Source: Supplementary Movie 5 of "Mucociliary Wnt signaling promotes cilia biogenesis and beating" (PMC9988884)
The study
The authors use Xenopus tropicalis (frog) embryos, whose skin carries multiciliated cells with motile cilia, to test whether Wnt signalling and the phosphatase Pp1 play any part in how these cilia form and work. Genes are knocked down with injected morpholinos, and some embryos are treated with okadaic acid, a phosphatase inhibitor.

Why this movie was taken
It is the control in a set of tracking movies comparing knockdowns with and without okadaic acid. Embryos were injected with a control morpholino (label "Co Mo") and treated with DMSO, the solvent alone (for this assay, from stage 26 to 32). Ten whole embryos, anaesthetised with tricaine, lie on a 1% agarose gel in one field, seen in greyscale without fluorescence. Each coloured dot or line is a manual track of one embryo, drawn on afterwards; the colours only tell tracks apart, and some are used twice. One image per second, 20 images; printed clock 00:00 to 00:19. No scale bar.

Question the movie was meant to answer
Do anaesthetised control embryos change position on the gel over 20 s, and if so how far and in which direction?

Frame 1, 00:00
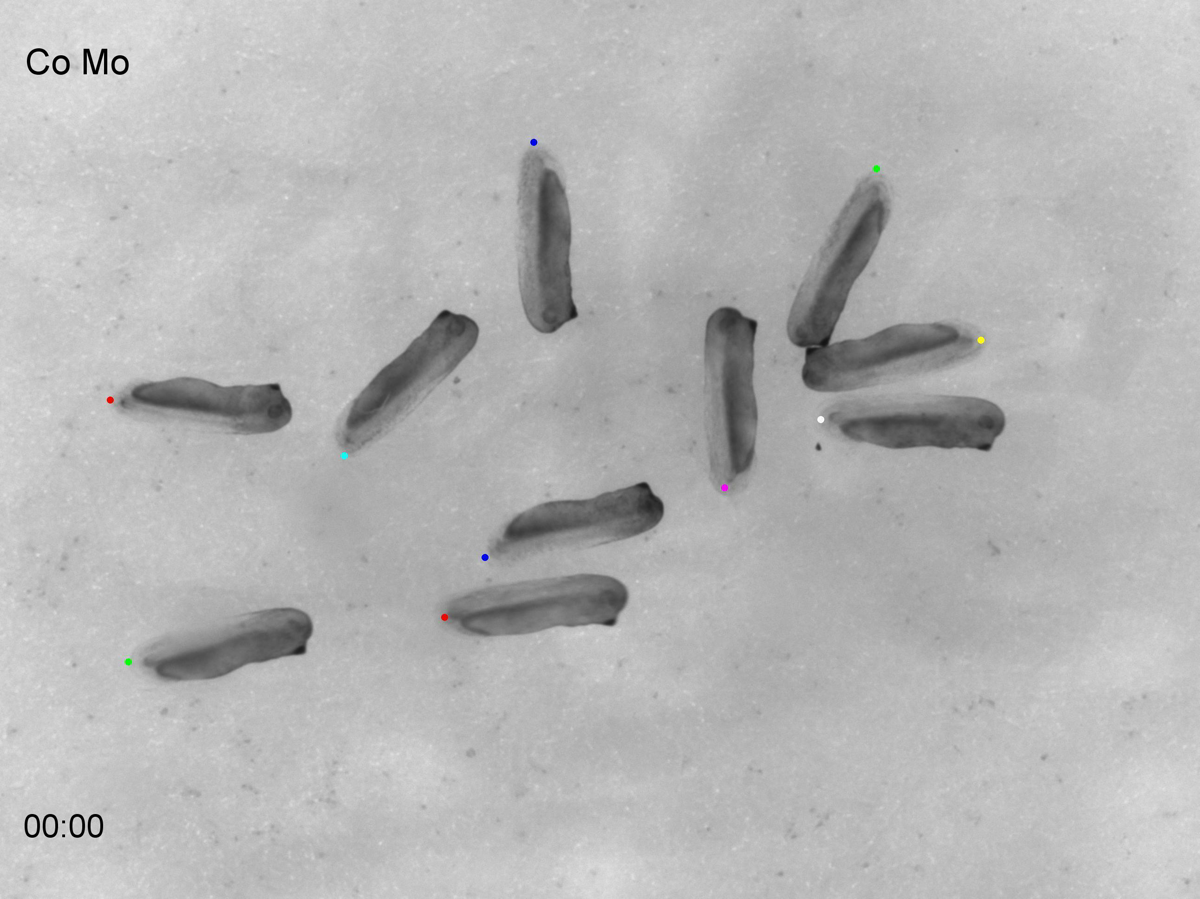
Each of these ten tailbud embryos carries its own motor in its skin: multiciliated cells, spaced among mucus-secreting and other epidermal cells, each bearing many motile cilia. In Xenopus embryos of this age, dynein-driven cilia beat with a shared polarity and drive fluid broadly from head to tail, and the reaction force can make an embryo glide head-first over a smooth surface. Tricaine blocks voltage-gated sodium channels and so silences nerve and muscle, leaving ciliary beating as the likely source of steady propulsion. Control morpholino and DMSO should leave that machinery intact, giving the baseline against which knockdowns and okadaic acid are compared.

The embryos look normally formed and lie on their flanks, with a dark cement gland under the head, a developing eye in several, and a translucent fin narrowing to the tail tip, where each track begins. Their bodies are fairly straight, without strong swimming bends, as expected under anaesthesia. The heads point in different directions, a useful internal test: ciliary drive should carry each embryo along its own axis, whereas bulk drift would carry neighbours the same way. Two embryos nearly touch at their cement glands, so contact or sticky mucus could hinder them. The tracks are still single points and the cilia are unresolved, so gliding cannot yet be judged.

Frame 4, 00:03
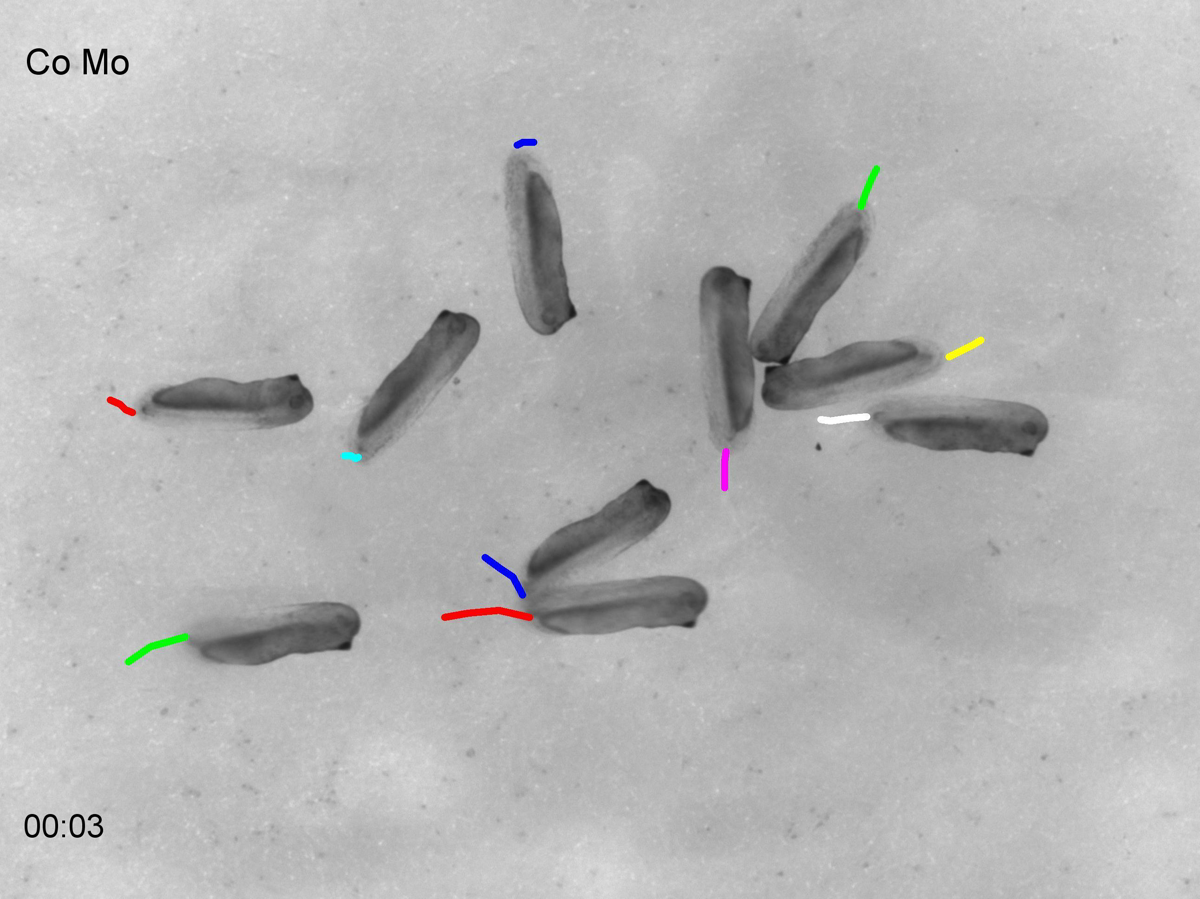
Ciliary propulsion now looks to be at work: most of these control embryos glide head-first, each along its own axis. The fastest, in the lower pair, covers nearly half a body length in 3 s, while others advance about a tenth to a third. Two close neighbours on the right slide in opposite directions past debris that stays put, which argues against stage drift or a common current. Bodies hold their shape without swimming bends, so muscle is an unlikely motor; polarised ciliary beating fits best, though cilia remain unresolved.

Three embryos mainly pivot, their tails swinging while their heads hardly advance. Sticky cement-gland mucus may tether the head, or thrust may be unequal across the body; near the fastest glider, its flow may also pull in the neighbour's tail. The pair close at their cement glands still advances together, so that contact has not stopped them, but one head has now reached the flank of a third embryo, where collision could alter its path.

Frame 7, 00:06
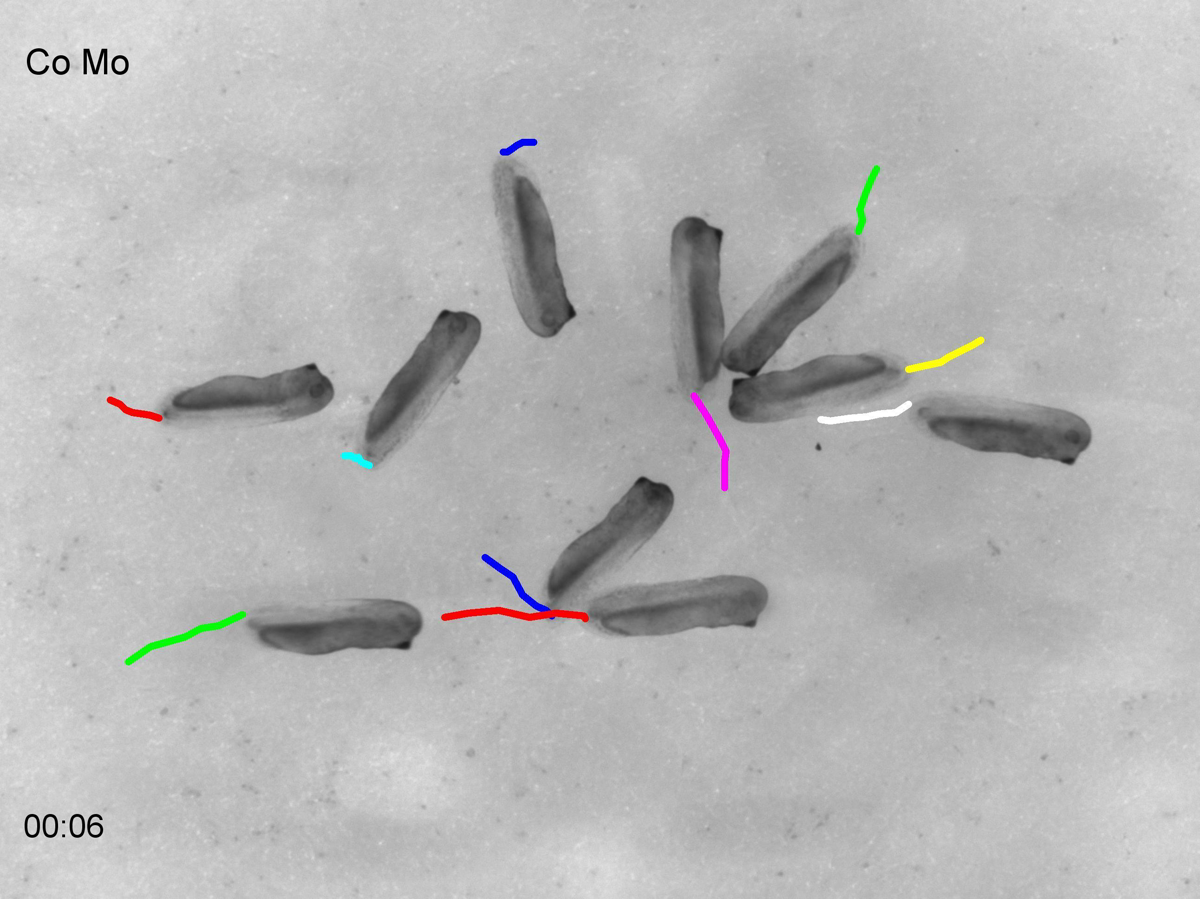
The embryos' thrust is now strong enough to move a neighbour. Of the two gliders whose cement glands lie close together, the upper one presses its head against the flank of the third embryo, with the lower one just behind, and the third shifts sideways by about a sixth of a body length while advancing about a third along its own axis. Its body stays straight, so contact pushing, perhaps helped by the pair's surface flow, explains the bent path better than steering. The embryo beside the pair still slides the opposite way, again arguing against drift.

The lower-left glider speeds up slightly and keeps turning gently, about 2° each second, toward its cement-gland side with no neighbour in reach; unequal ciliary thrust across the body is a plausible cause. The former fastest embryo covers about a third of a body length, then almost stops in the last second. Snagging of cement-gland mucus on the gel is my guess; a ciliary pause cannot be excluded.

Two pivoting embryos still turn slowly around nearly fixed heads, which fits tethering. The lower one swings about another 12°, then stops at about 00:05 as its neighbour's tail draws clear, so contact or flow from that neighbour may have been helping to move its tail.

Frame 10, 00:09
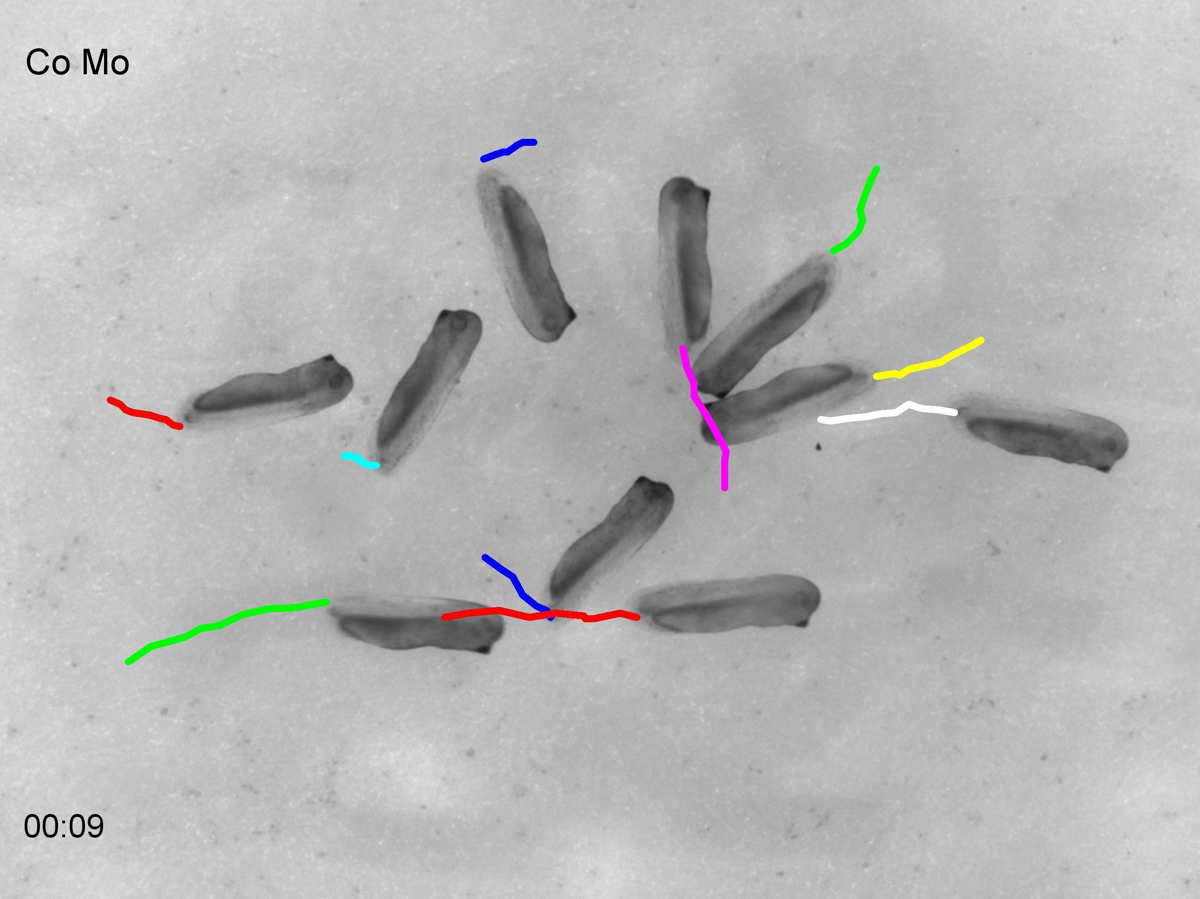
The skin's ciliary thrust persists and in one embryo seems to become more effective. The lower-left glider adds almost half a body length, up from about a third in the previous 3 s, still turning gently toward its cement-gland side and with its body unbent. Rising ciliary output or falling friction on the gel could explain the gain. The former leader crawls for another second, then resumes gliding with no swimming stroke, gaining a little under a third of a body length in all. This recovery fits a mucus snag giving way, though a brief ciliary pause remains possible.

The embryo pushed by the close pair keeps advancing and edges a little further sideways, until only its tail lies beside their heads. The pair follows into the space it has vacated, while their neighbour still glides the opposite way.

Among the pivoting embryos, the uppermost and the one left of centre keep swinging their tails about nearly fixed heads, by about 7° and 5°. Such slow, even turning fits continuous thrust against a tether. The lower one stays still while its fast neighbour glides away, which keeps open the idea that this neighbour, rather than its own cilia alone, had moved its tail.

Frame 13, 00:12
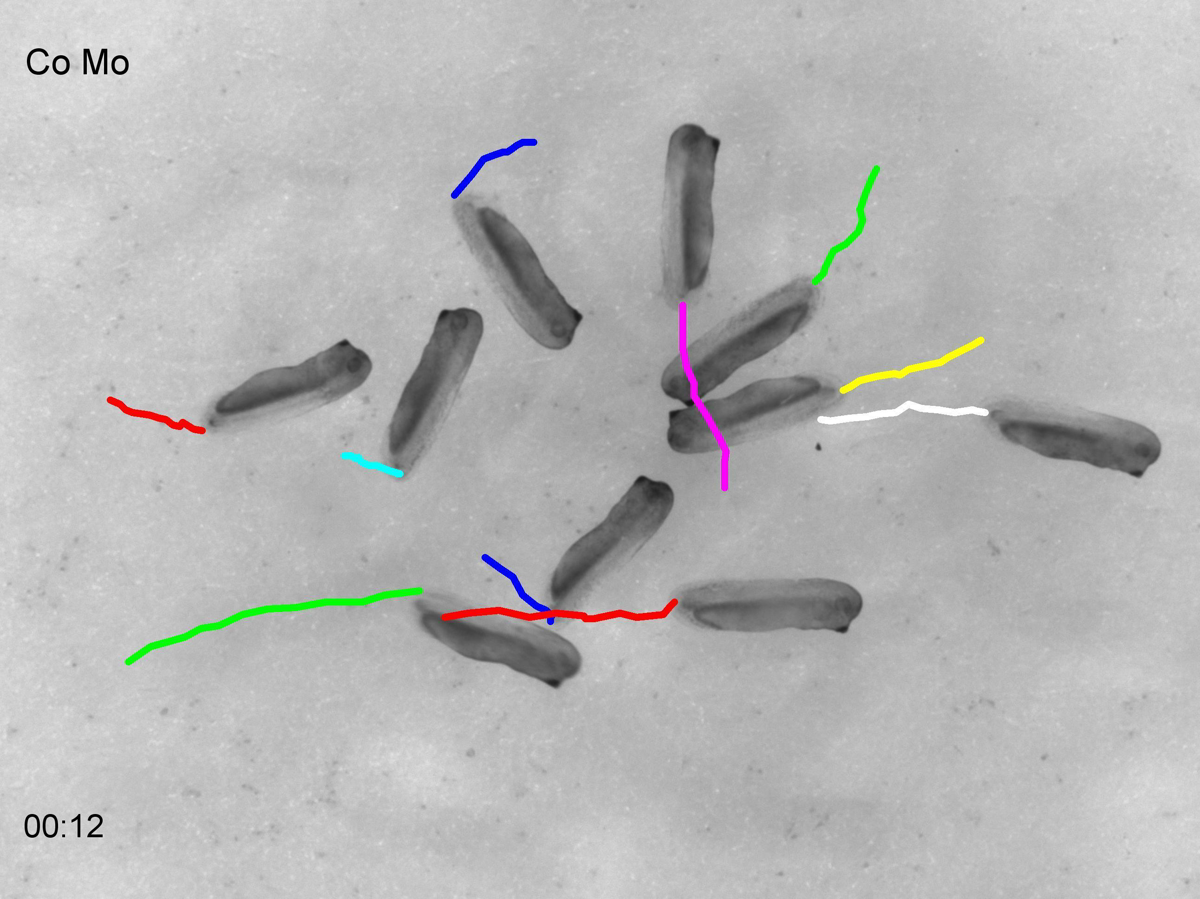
Ciliary thrust still carries most embryos head-first, and neighbours can redirect it. The lower-left glider keeps its pace, about half a body length, but turns about 16° as its head reaches and passes the tail of the stalled lower embryo, against about 6° in each earlier 3 s. The turn continues in the direction it was already taking, toward its cement-gland side, so the encounter seems to have sharpened an existing curve rather than started one. Its body stays unbent, which favours collision or interacting surface flows over muscular steering. The neighbour's tail barely moves, which suggests that a passing glider does not readily drag a resting tail; firm adhesion to the gel is likely.

The formerly pushed embryo has cleared the close pair and now advances nearly straight, supporting contact as the cause of its earlier sideways path. The pair moves on together, still touching or nearly so near their cement glands, but slows in the last second, while their neighbour glides the opposite way.

The former leader advances for a second, then nearly stalls again, consistent with repeated mucus snagging, though cilia are unresolved. The uppermost pivoter turns about 14°, twice as much as before, and the one left of centre keeps its slow, even turn: these embryos still generate thrust.

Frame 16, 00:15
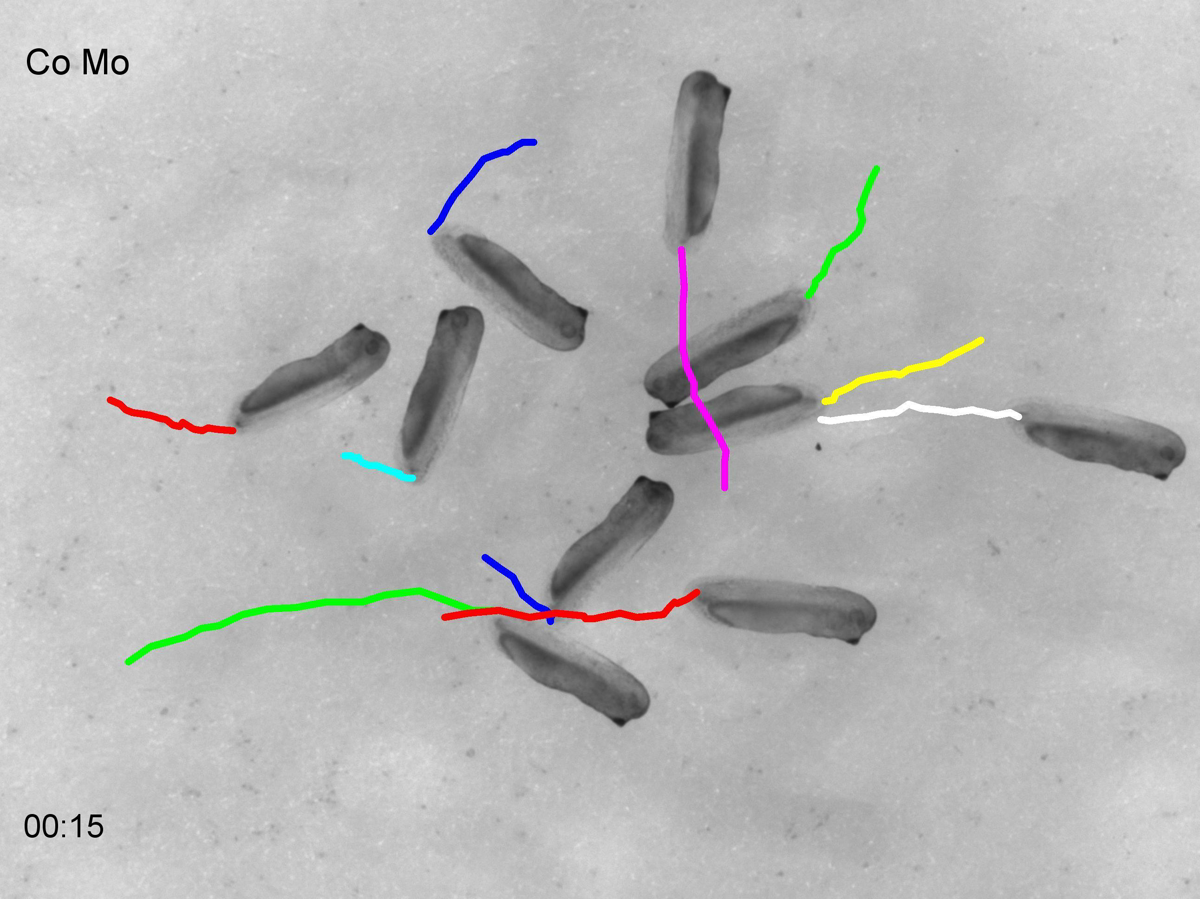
Ciliary thrust keeps driving these control embryos, though speeds now differ widely. The lower-left glider covers almost half a body length but slows by about half in the last second, while its back and tail are still passing the stalled embryo's tail. It goes on turning toward its cement-gland side, about 9° in these 3 s, although its head is well clear of that tail. The collision therefore did not simply set a new straight course; a lasting imbalance of thrust or drag across the body fits better. The stalled tail stays put as it passes, strengthening the case for adhesion, perhaps at more than the head.

The embryo freed from the close pair advances about a third of a body length, nearly straight. The pair behind it gains only about a tenth, roughly half its earlier average pace, so removing the obstacle did not speed it up; drag from their mutual contact is my guess. The former leader creeps and tilts about 7° toward its cement-gland side, as if thrust were acting around a snag.

The uppermost pivoter swings its tail by roughly 17° about a slowly shifting head, and the one left of centre turns about 6°. Neither bends, so muscle remains an unlikely motor.

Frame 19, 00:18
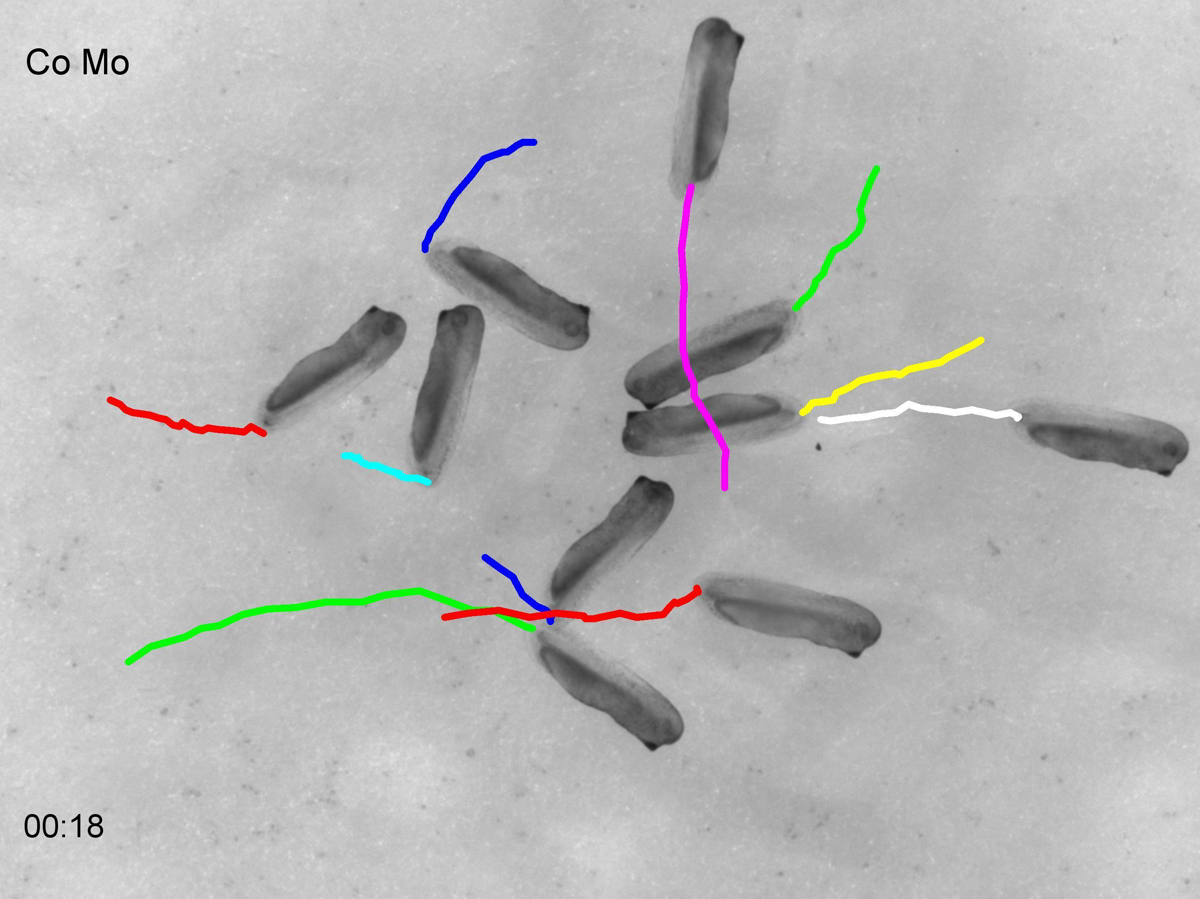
Propulsion is now uneven: the embryo freed from the close pair is the fastest, gliding another third of a body length head-first, while others falter. The lower-left glider, already slowing, covers only about a quarter, surging once and then nearly stopping in the last second with nothing ahead of its head, though its tail still lies close to the stalled embryo's tail. The embryo on the far right, clear of neighbours, has almost halted, so collision with another embryo cannot explain that stop; local adhesion to the gel or a dip in ciliary output could, and the movie cannot separate them.

The former leader turns by about another 7°, its head moving roughly twice as far as its tail, so it pivots about a point toward the rear of the body. Because the cement gland moves, my earlier guess of a snag there no longer fits; adhesion further back is more likely.

The close pair still creeps about a tenth together. The uppermost pivoter turns about 7° and then stops by 00:17, just as its back comes up against, or nearly against, the head of the embryo left of centre, so contact may have blocked it. That neighbour keeps its slow turn, about 5°, and the lower one stays still. Motion along such different axes continues to argue against drift.

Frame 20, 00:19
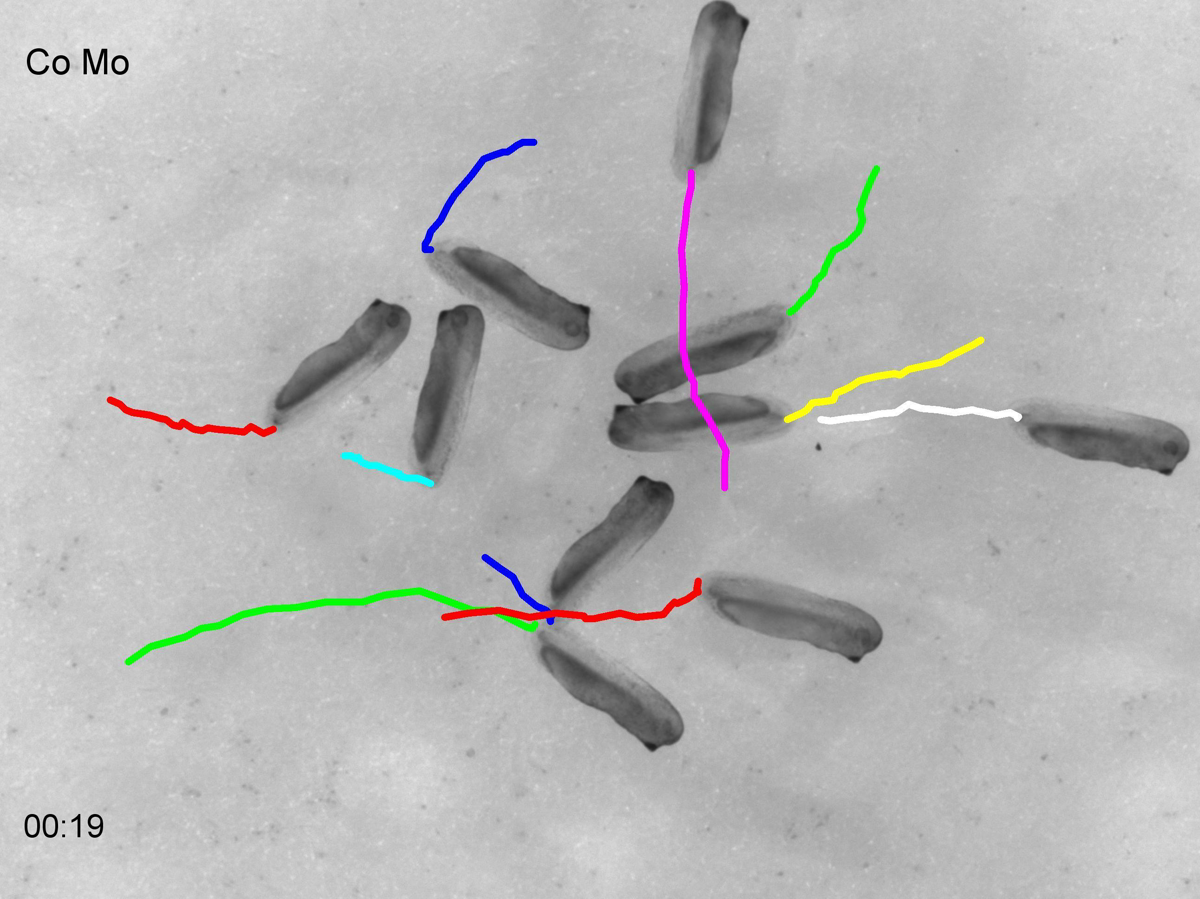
Ciliary thrust appears still present at the end, but only four embryos visibly use it to travel. The freed embryo and the lower member of the close pair each glide almost a tenth of a body length head-first; the pair's upper member and the far-left embryo gain slightly less. The pair thus speeds up with cement glands still close, which weakens my guess that mutual contact was the steady brake; changing adhesion to the gel is likelier. The other six, including the lower-left glider and former leader, hardly move.

Over 19 s, these controls answer the question: they do move, mostly head-first along their own axes, from about one to over two body lengths for most gliders. The three pivoters mainly turn, so their tail tracks overstate travel. Straight bodies and divergent headings favour polarised ciliary beating over muscle or drift, though this control alone cannot test Wnt or Pp1.

